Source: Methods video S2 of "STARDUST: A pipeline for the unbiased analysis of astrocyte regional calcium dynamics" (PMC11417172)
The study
The authors describe software steps that find small regions of calcium activity in astrocytes and extract fluorescence signals from each. The paper's recordings are two-photon movies of acute hippocampal slices from adult mice, with virus (AAV5-gfaABC1D) used to express the sensor in astrocytes.

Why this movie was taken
It is a reference recording for the first step, when users judge raw recording quality before analysis. It is from hippocampal CA1. The single greyscale panel should be lck-GCaMP6f, a membrane-targeted calcium sensor in astrocytes (brighter when calcium rises). A static tdTomato marker is used in the paper but no second channel is displayed here. No drug is mentioned for this movie. Bruker two-photon microscope, 25X objective, 1.6X digital zoom, 40 µm deep, recorded at 1 Hz; no clock is printed, and whether all recorded frames are kept is not stated. Scale bar 50 µm.

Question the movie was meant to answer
How clearly can calcium signals be told apart from the background in this recording, and does the field stay stable?

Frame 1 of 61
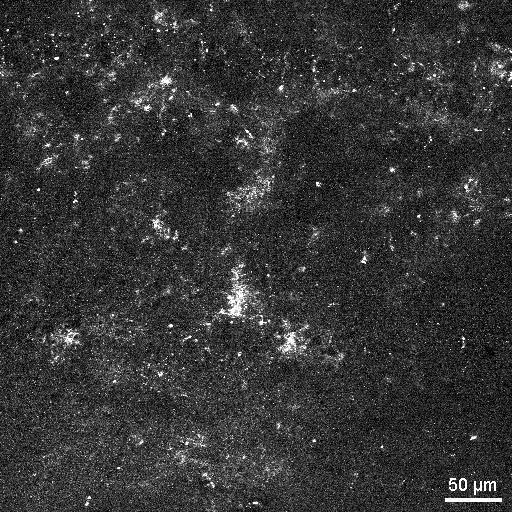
The astrocytes of CA1 are being watched during ongoing calcium signalling in an adult slice, with no drug mentioned. Each astrocyte sends branches into thousands of fine leaflets that fill a territory roughly 50 µm across and lie against synapses and vessels. Lck tethers GCaMP6f to the plasma membrane, so the sensor favours these leaflets over the soma. From other work, their local calcium rises come from IP3-triggered release from the endoplasmic reticulum, mitochondrial efflux and entry across the membrane, and most last seconds, so 1 Hz sampling should catch the slower ones and blur the briefest.

At this moment, signal is concentrated in scattered domains rather than shared across the astrocyte network. A few spongy patches about 25–50 µm across, near the centre and to either side below it, probably cover parts of single astrocyte territories, while many spots a few micrometres wide may be individual process microdomains. The dim, grainy areas between them could hold resting astrocytes, weakly expressing ones or neuronal structures.

One frame cannot separate high calcium from dense sensor-bearing membrane, and some compact spots could be autofluorescent. The test is which domains rise and fall above the noise while the tissue stays in place.

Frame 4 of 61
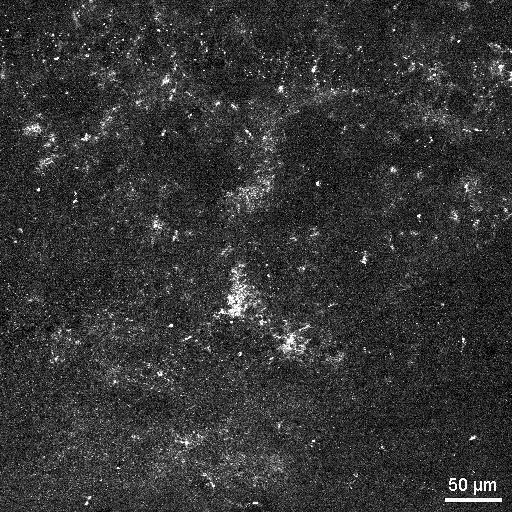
Separate astrocyte domains are now rising and falling on their own schedules over about 3 s, if every frame was kept, so at least part of the signal is real calcium dynamics. The territory patch at lower left loses most of its signal stepwise, and the cluster at upper left dims too, probably as calcium is pumped back into the endoplasmic reticulum and out across the membrane. A domain at the far left edge brightens by the third frame and stays up, while a nearby strand of process also strengthens. Just above the centre, a small domain peaks in the second frame and then fades, so some events last only a sample or two.

The two brightest patches below the centre barely change, which fits either sustained calcium or dense sensor-bearing membrane. Compact spots hold both position and brightness, arguing against tissue drift and marking them as possible autofluorescence. No wave links the active domains, so their triggers are probably local.

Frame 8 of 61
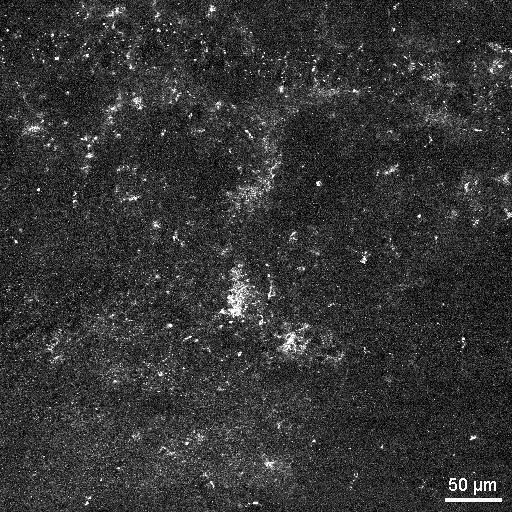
Local calcium events keep turning over among the astrocyte processes within about 4 s, if every frame was kept. In the upper-left group, one domain below the persistent edge domain fades within two frames, while beaded signal builds below a neighbouring strand over the last two. That sequence could be calcium spreading a short way along one branch, but faint signal was already there, so separate microdomains firing in turn is as likely. At the same time two domains farther along the strand, where it joins the arc over the dark area, strengthen steadily from frame 6 or 7, so this stretch of processes is becoming more active.

Nearby, two arcs brighten around a dark centre, about 25 µm apart, the lower from frame 6 and the upper from frame 7; these may be leaflets or an endfoot wrapping a cell body or vessel. Elsewhere, a thin process beside the brightest patch lights up by the end, and a small domain near the lower edge sharpens.

The two bright patches still hold steady, which increasingly favours dense sensor-bearing membrane or sustained calcium over brief transients. Fixed spots stay put, so tissue drift does not explain these changes.

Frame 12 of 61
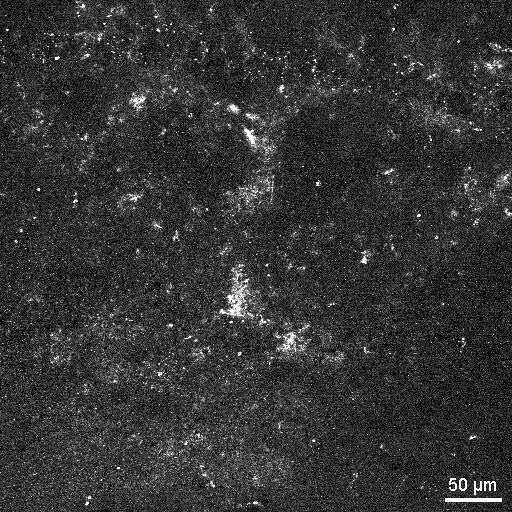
A new calcium event is recruiting a row of astrocyte domains above the centre, along the edge of a dark area. The domain at the upper end strengthens first, and over the next two frames its neighbour and a slender process about 28 µm away swell into the brightest signal there. The staggered rise could be calcium-induced release passing along one branch at roughly 10–15 µm/s, if every frame was kept. Neighbouring domains sharing one trigger, such as a vessel or local synapses, would look similar at 1 Hz. On the opposite shoulder of the same arc, about 100 µm away, a domain that has been filling since frame 7 reaches its peak, so two parts of the border are active together without visible traffic between them.

Elsewhere calcium is being cleared. The thin process beside the brightest patch fades, as does the beaded upper-left group. The left-edge domain, earlier called persistent, has now dimmed, so it was a longer event of about 10 s. Of the two arcs, the upper fades while the lower stays bright, so they probably act as separate microdomains.

A straight process about 25 µm long, at the edge of the hazy patch above the brightest one, lights at frames 11–12. Its straightness would suit a process laid along a vessel.

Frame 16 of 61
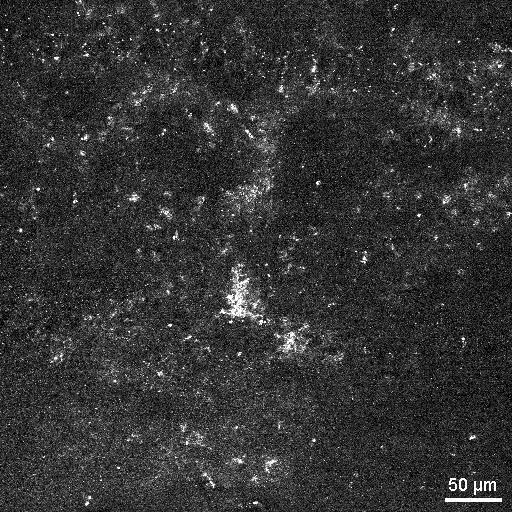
The calcium event beside the dark area above the centre stays local and is then cleared. Signal in the slender process first forks and spills into adjoining leaflets along the dark edge, becomes broader and patchier, and mostly disappears about 3 s after its peak, if every frame was kept. A thin strand remains, perhaps a branch dense in sensor-bearing membrane. The short reach suggests that release failed to recruit more of the cell, as pumps and buffering outpaced it. The domain on the far shoulder of the arc also clears, but more slowly.

Left of centre, one domain fades as a neighbour about 10–15 µm away rises and widens, which could be short-range spread or independent firing. Another domain, left of the forked process, appears only in the last two frames. Near the lower edge, a domain ignites and grows, and a second joins about 25 µm away.

The lower arc shrinks to a compact spot, which weakens the endfoot idea. The brightest patch strengthens along one side of its base, and its core rises by about a tenth to frame 16. Membrane density may set most of its brightness, but some of the signal there is changing calcium. Fixed spots still argue against drift.

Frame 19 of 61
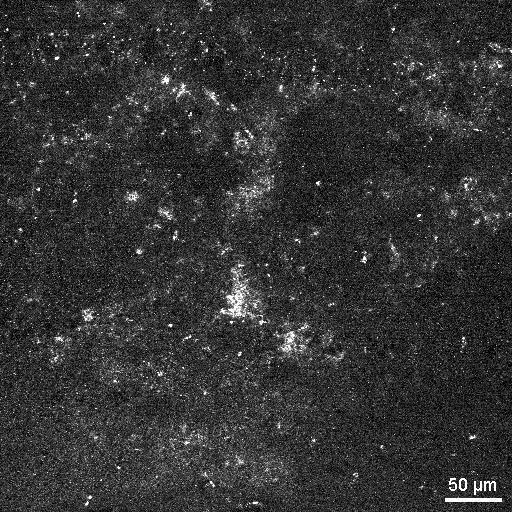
Astrocyte domains keep firing locally and clearing within seconds, and some are repeating. Beside the thin strand left by the earlier event, the domain that peaked at frame 2 fires again: it reappears at frame 17, branches over the next frame, then rounds out to about 15 µm with a dimmer centre by frame 19. It takes much the same shape as before after about 16 s, if every frame was kept, so a fixed group of leaflets is probably being reused. The strand itself changes little, supporting dense membrane there.

Along the arc bordering the upper left dark area, separate domains strengthen over about 2 s, first at the crest, which was also bright at the start, and then to the right. That could be spread along a process, or neighbours answering a shared input. To the right of centre, a slender process lights up, peaks within about 2 s and then turns fainter and broader, as expected if calcium spreads into adjoining leaflets while being removed.

The lower-edge pair fades into diffuse signal while a new domain ignites at lower left. The two bright patches and the fixed spots hold position, so drift remains unlikely.

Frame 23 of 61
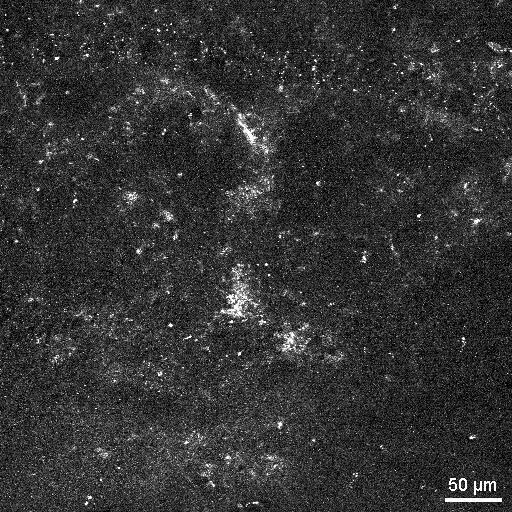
A calcium rise has re-recruited the slender astrocyte process beside the dark area above the centre, about 10 s after its earlier event if every frame was kept. The round domain next to it is cleared over frames 20–21, the thin strand stands out at frame 22, and by frame 23 roughly 35–40 µm of process is bright. The strand may still be membrane-dense, but its strong rise shows that it is calcium-active. Its recurrence suggests that the stores or entry routes have recovered.

Along the bordering arc, the crest domains fade first and the one to their right remains bright through frame 22, then dims as the strand rises. This order could be a slow relay towards the strand, but so much of it brightens within one frame that a shared trigger or faster propagation is equally plausible.

The lower-left domains fade, while another brightens near the right edge, so turnover remains local. The two bright patches and fixed spots stay in place.

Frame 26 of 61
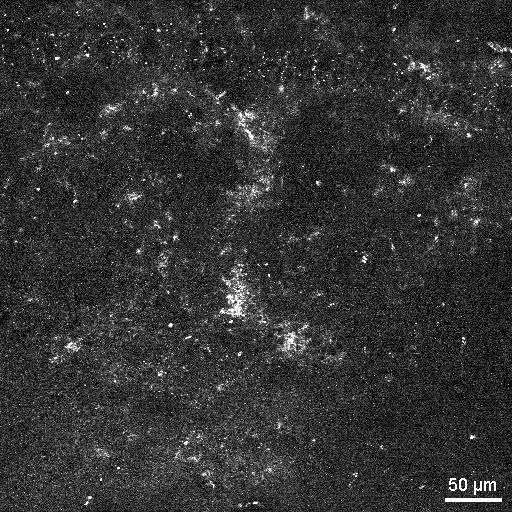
Calcium in the re-recruited process beside the dark area spreads into adjoining leaflets before being cleared. The signal broadens beside the strand's upper half at frame 24, stays wide at frame 25, and by frame 26 shrinks towards a thin core with a patchy upper end. Its first event followed much the same course, so this branch and its leaflets probably form a repeatedly used calcium domain, with similar release and removal each time.

Over the same 2–3 s, if every frame was kept, a domain on the left limb of the arc grows to about 15–20 µm. It lies over 100 µm from the strand, beyond a typical territory, and nothing visibly travels between them, so independent firing is more likely than a relay.

Left of centre, one microdomain fades while another appears at frame 25 and lengthens. Lower-left and upper-right domains are strong by frame 26. The brightest patch keeps its core but gains signal along its left flank, supporting active leaflets within membrane-dense tissue.

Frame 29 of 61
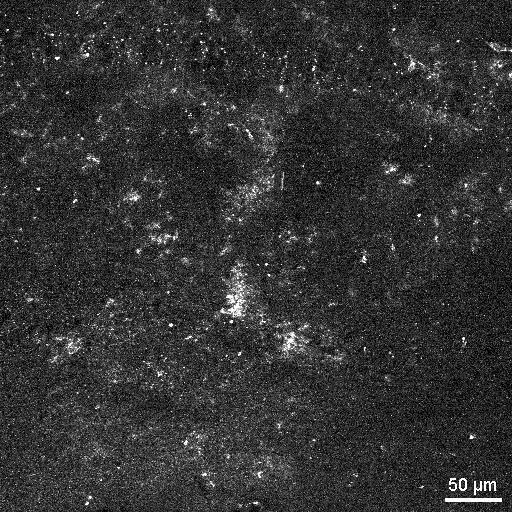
Calcium clearance is finishing in the re-recruited strand while new domains fire elsewhere. The strand's leaflets dim from frame 27, and by frames 28–29 only a short core remains, over about 3 s if every frame was kept. The domain on the arc's left limb also fades, with no sign that either event set off the other.

Left of centre, the domain that had lengthened weakens, and another about 20 µm away starts small and widens to roughly 25 µm by frame 29. This could be calcium release spreading through neighbouring leaflets, or several microdomains answering one local input. Farther left, faint spots grow into a compact domain. A straight process about 15 µm long, just beyond the hazy patch, peaks at frame 28 and is already dimming at frame 29. Its smooth rise and fall suggests a brief calcium event in a real process. It runs parallel to the straight one that lit at frames 11–12, about 8–9 µm away, so the two may be endfeet on either side of a capillary.

The upper-right domain peaks at frame 27, then dims. The brightest patch loses its left-flank signal but keeps its core, supporting transient leaflet activity around a largely stable centre. Fixed spots still show no drift.

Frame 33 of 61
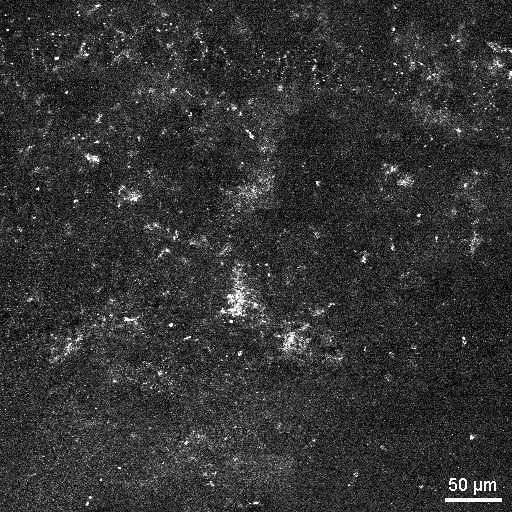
Calcium in the domain left of centre is being cleared unevenly, leaving small microdomains in place of the roughly 25 µm patch. Its middle dims over frames 30–31, a few short strands persist, and a new domain about 30 µm nearer the brightest patch emerges around frame 31 and is clear by frame 33. The dim tissue between them suggests leaflets with separate release and pumping, though weak spread along one branch remains possible.

Farther left, two compact domains stay active for about 4 s, if every frame was kept. One gains an active flank about 10 µm away from frame 31, probably by recruiting adjoining leaflets. Well to the right of centre, a pair of domains about 17 µm apart peaks within a frame of each other at frames 30–31 and starts to fade together, as expected of one branch or one shared input. A process left of the brightest patch lights up abruptly at frame 33, while a domain near the right edge builds over frames 32–33.

The brightest patch now gains signal on its right flank around an unchanged core. The straight process beyond the hazy patch is back to its resting brightness by frame 31, so its event lasted only about 3–4 s.

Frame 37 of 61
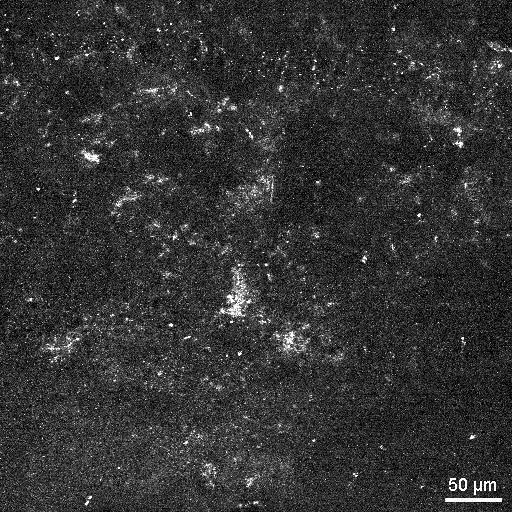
Calcium is extending along an astrocyte process at the lower border of the upper-left dark area. The compact domain there gains a flank at frame 34 and lengthens from about 20 to 30 µm over frames 35–37, while a second segment, about 15 µm beyond its other end, emerges from frame 35. Two-way spread along one branch, probably by calcium-induced release, fits, but a neighbouring process responding to the same input would look similar.

Over about 2 s, if every frame was kept, domains on the crest of the arc and within the dark area strengthen too. Such clustering hints at shared local drive, although chance overlap is possible. The compact domain farther left stays strong, indicating longer release or entry.

Clearance continues in the process left of the brightest patch and near the right edge, while two lower-edge domains and one toward the right edge become active. The brightest patch's right flank dims around its stable core. The straight process at the edge of the hazy patch, last lit at frames 11–12, fires again at frames 35–37 while its parallel partner stays dark. In striatal slices, endfeet on small vessels show local events with the same membrane sensor (PMC10066375), so independent endfeet beside a capillary are likely here, though no vessel marker confirms it.

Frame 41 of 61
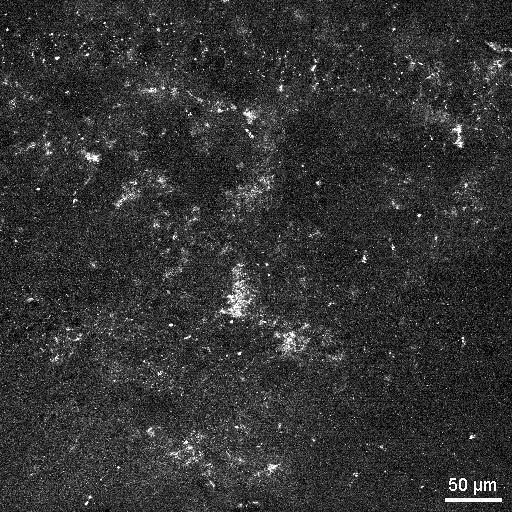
Calcium activity is advancing along the crest of the arc toward the upper end of the re-recruited strand. The crest domain strengthens through frame 39 as a new one starts about 25 µm beyond it, and by frames 40–41 the new domain is bright while the first dims. This could be release relayed along one branch at roughly 10–15 µm/s, if every frame was kept, or neighbours answering one input in turn. The strand itself keeps only its short core, so any relay stops there.

The domain within the dark area spreads into a hook over frames 38–39, then clears. On the lower border, the lengthened domain persists and becomes more diffuse, as expected if adjoining leaflets join in. Toward the right edge, a domain that began near frame 36 reaches its peak.

The lower-edge pair fades by frame 39, then fine processes light up around frame 40 and become patches spanning about 110 µm. That exceeds one typical territory, so shared drive or several astrocytes firing independently is likelier than one cell's event. The lower-left patch flares again at frame 38 and is back near its resting level by frame 40. The brightest patch's core and fixed spots hold, again arguing against drift.

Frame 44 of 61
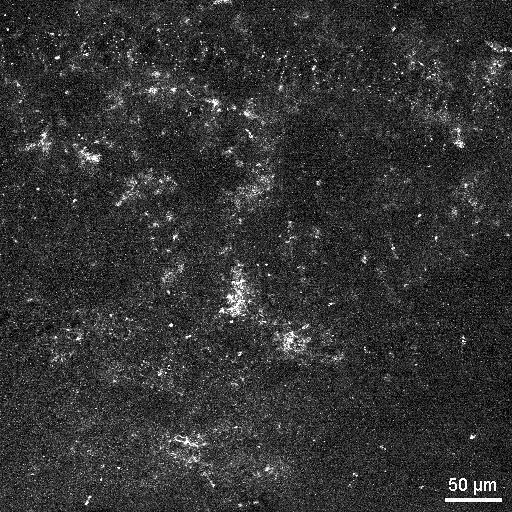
Calcium activity on the arc is turning back toward the crest, which weakens the one-way relay I suggested earlier. The domain about 30 µm crestward of the strand's upper end brightens again at frame 42 and stays up, while the one at the strand fades over frames 42–44. Re-firing microdomains, or alternating local inputs, fit better. Just inside the dark area, a domain flares at frame 42 and is mostly cleared by frame 44.

Farther left, scattered spots merge into a branched domain over about 2–3 s, if every frame was kept, probably as release recruits adjoining branches. The compact domain about 45 µm away widens too, so shared drive is possible. On the lower border, signal fills the gap between two segments, forming an arch of about 55 µm; this supports spread among connected leaflets.

At the lower edge, fine processes sharpen abruptly at frame 44 within a previously diffuse patch as its neighbour dims, showing separate timing. The brightest core and fixed spots hold position.

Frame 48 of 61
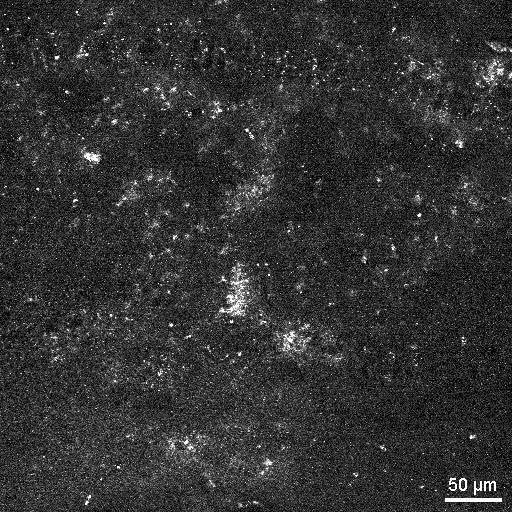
Calcium removal now dominates among the left-hand astrocyte domains, at different rates in neighbouring processes. The branched domain at far left weakens from frame 45 and is almost gone by frame 48, over 3–4 s if every frame was kept. The compact domain about 45 µm away loses its flanks, shrinking from about 20 to 15 µm, but keeps a bright core. This divergence weakens the shared drive I suggested earlier, though one input with different local clearance remains possible. Prolonged release or entry could sustain that core.

On the arc, the domain at the strand's upper end clears while the more crestward one lasts through frame 47 and then becomes more diffuse. A small domain below the strand flares at frame 45 and fades within about 3 s. The lower arch dims but persists. The fine lower-edge processes stay at their brightest over frames 45–47, start to clear at frame 48, and give way to a neighbour about 70 µm away that lights in that frame.

Activity continues elsewhere: an upper-right domain strengthens to about 30 µm by frame 48. Fixed spots show no drift.

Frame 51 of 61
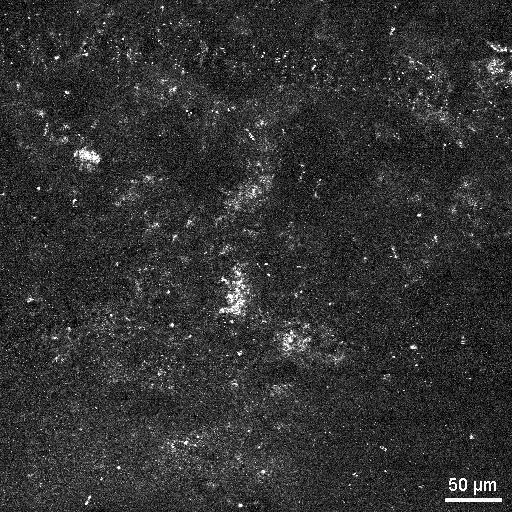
The compact astrocyte domain at far left is recruiting its surroundings again, so its shrinkage by frame 48 was a lull rather than the end of its activity. A flank and a thin adjoining process light up at frame 49. The process fades by frame 50 as the domain widens from about 15 to 25 µm with a lower lobe, and by frame 51 the upper part stays bright while the lobe dims. A core still high in calcium could have re-triggered release in neighbouring leaflets, with the lobe now clearing first; renewed local input is equally plausible. Small spots and a short process 25–45 µm away also strengthen over frames 50–51, but no signal visibly bridges the gap.

Elsewhere clearance continues: the lower arch and the lower-edge domains fade, and the upper-right domain shrinks by frame 50. A small domain emerges below the second bright patch at frame 50. The brightest patch's left flank is raised again, as it was near frame 26, which supports active leaflets beside a steadier centre. Both patches' cores and the fixed spots hold position, so drift remains unlikely.

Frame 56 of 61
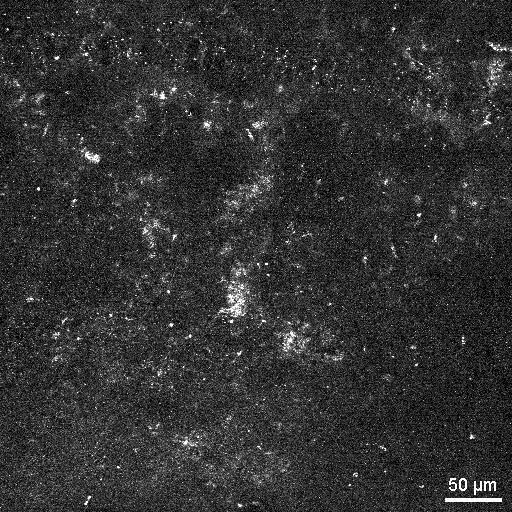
Calcium is building in a branched astrocyte domain left of centre while the arch on the dark area's lower border is being cleared. A few spots strengthen at frames 52–53, and by frames 55–56 they join into processes about 25 × 35 µm, over 4 s if every frame was kept. This slow filling suggests stepwise recruitment of neighbouring leaflets. The arch, about 40 µm away, loses its outer segment by frame 53 but keeps a small core; no signal visibly bridges the two, so a handover is only one possibility.

The far-left compact domain loses its lower lobe by frame 53 and shrinks to a narrow core, so its renewed recruitment was brief while calcium stays high in the core. On the arc, the crest brightens from frame 53 and the left limb follows at frames 54–55, then becomes diffuse, fitting short spread or shared input.

A microdomain inside the dark area flares at frame 56. The small domain below the second patch has cleared, while both patches' cores hold position.

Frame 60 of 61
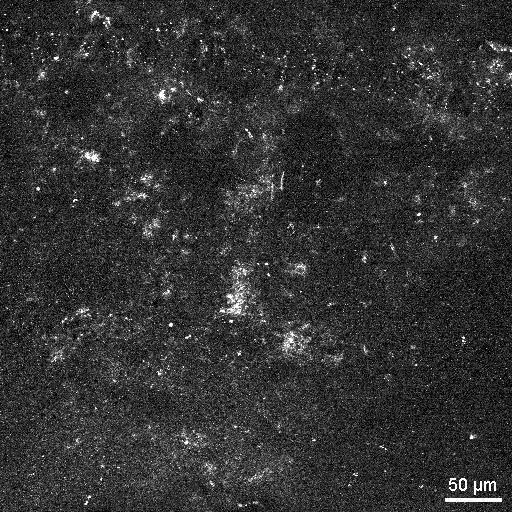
Calcium is shifting between neighbouring astrocyte microdomains left of centre. The branched domain that filled by frame 56 shrinks over frames 57–60, while a short process and a cluster about 25–40 µm away strengthen at frame 59 and stay up. Release could have passed along a shared branch, but no signal bridges them, so separate local inputs fit as well. Inside the dark area, the flaring microdomain widens at frame 57, breaks into strands at frame 58 and is nearly gone by frame 59, as expected when clearance outpaces release.

New events start elsewhere: an upper-left domain is active from frame 57, and another appears right of the brightest patch at frame 60. The far-left compact domain still holds high calcium.

The two straight parallel processes beside the hazy patch are active together for the first time: one brightens over frames 58–59 and the other joins at frame 60. Each has now fired again in the same place, which suits endfeet along one capillary, and their near-coincidence could mean a shared vascular or local input. Bright cores and fixed spots show no drift.

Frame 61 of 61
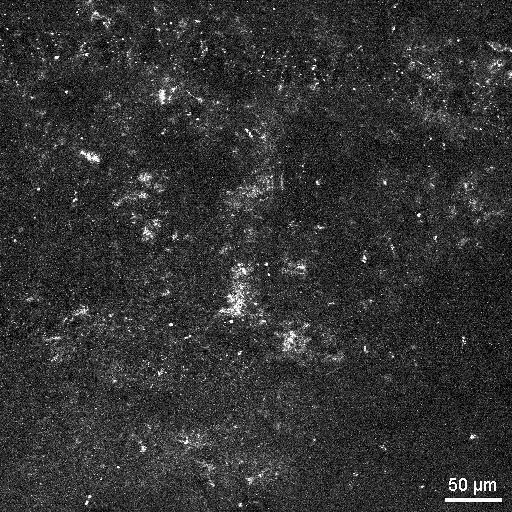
Astrocyte calcium stays high in the left-hand domains over this last step, about 1 s if every frame was kept, so release or entry still keeps pace with removal there. Left of centre, the short process and its neighbouring clusters persist, with the process now a more continuous strand about 25 µm long. Signal lasting from frame 59 is unlikely to be single-frame noise, but gaps between the domains still leave a shared branch unproven. The far-left compact domain lengthens slightly toward its upper end, perhaps by recruiting adjoining leaflets. The upper-left domain narrows while a thin process beside it sharpens.

The parallel processes beside the hazy patch dim together, as a short calcium event in paired endfeet would, though the vessel itself is not labelled.

Bright cores and fixed spots have slid by slightly less than 1 µm since the start, too little to create these events. Repeated multi-frame rises and falls separate many calcium events from background, though the faintest and briefest remain hard to tell from noise.

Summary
Astrocytes in this CA1 slice raise calcium in small, separate parts of their processes, and membrane-tethered lck-GCaMP6f reports it. In other work, store release, mitochondrial efflux and membrane entry raise calcium, while pumps remove it; this movie cannot separate these sources. Over about 60 s, if every frame was kept, detected events typically lasted about 5 s, with no network-wide wave. Large dark areas, bordered by active arcs, are probably territories of astrocytes with little or no sensor.

Several sites were reused. A slender process above the centre was recruited around frame 12, cleared by frame 16, then rose again at frame 23 with spread into leaflets through frame 26. A domain beside it fired at frame 2 and again at frames 17–20. On the lower border of the dark area left of centre, a domain already raised from frame 6 lengthened into an arch over frames 34–44 and largely faded by frame 53. A branched domain nearby filled over frames 52–56, then gave way to neighbouring clusters by frame 59. A compact far-left domain stayed active from about frame 29 to the end. Apparent relays were short and usually equally consistent with shared or independent local input.

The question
The movie answers it partly. Larger calcium events stand clearly above background because they rise or fall over several frames while neighbouring tissue does not: examples are the process above the centre (frames 12–16 and 23–29), the far-left domain (bright at 33, 48 and 61, low at 1 and 16) and the branched domain (52–60). Active sites are sparse: at one noise-based threshold about 2% of the field is active on average, against about 10% in the paper's companion recording, although background and noise look similar. That fits the low fluorescence, probably from poor viral expression, that the paper describes for one of its two reference movies; the two may be displayed on different scales. The faintest and single-frame signals remain hard to separate from noise.

The field is laterally stable: fixed structures slide smoothly by slightly less than 1 µm over the whole movie. Steady bright patches lose about 12–15% while unlabelled tissue stays constant, so bleaching or a small focus shift is likely, and neither can be excluded without the tdTomato channel.

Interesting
1. The far-left domain held high calcium for about 30 s while its flanks came and went, and the lower-border domain stayed raised for about 40 s. Persistent entry, repeated release or slow clearance could sustain them. I am confident they persist, but unsure of the cause. Removing external calcium, or using IP3R2-knockout mice, would help separate entry from store release.

2. The slender process was recruited twice about 11 s apart, and the domain beside it twice about 16 s apart with nearly the same shape. These may be preferred release sites with a refractory period. Confidence is good for reuse but low for any rhythm, as two events each cannot establish one. Longer, faster recordings, with and without tetrodotoxin, would test recurrence and neuronal drive.

3. Two straight, parallel processes about 8–9 µm apart, beside the hazy patch, fired repeatedly in place: one at frames 11–12, 35–37 and 58–61, the other at 27–29 and 60–61. Endfeet along a capillary are the likely reading, with moderate confidence, since spontaneous endfoot events are known in striatal slices (PMC10066375). A vessel dye would settle it.

4. The brightest patch was mostly steady, but its core rose by about a tenth near frame 16, its left flank brightened near frames 24–28 and 45–55 and its right near frame 32. Transient leaflet activity in dense sensor-bearing membrane would explain this; confidence is moderate. Normalising to tdTomato and chelating astrocyte calcium would separate dense membrane from sustained calcium.

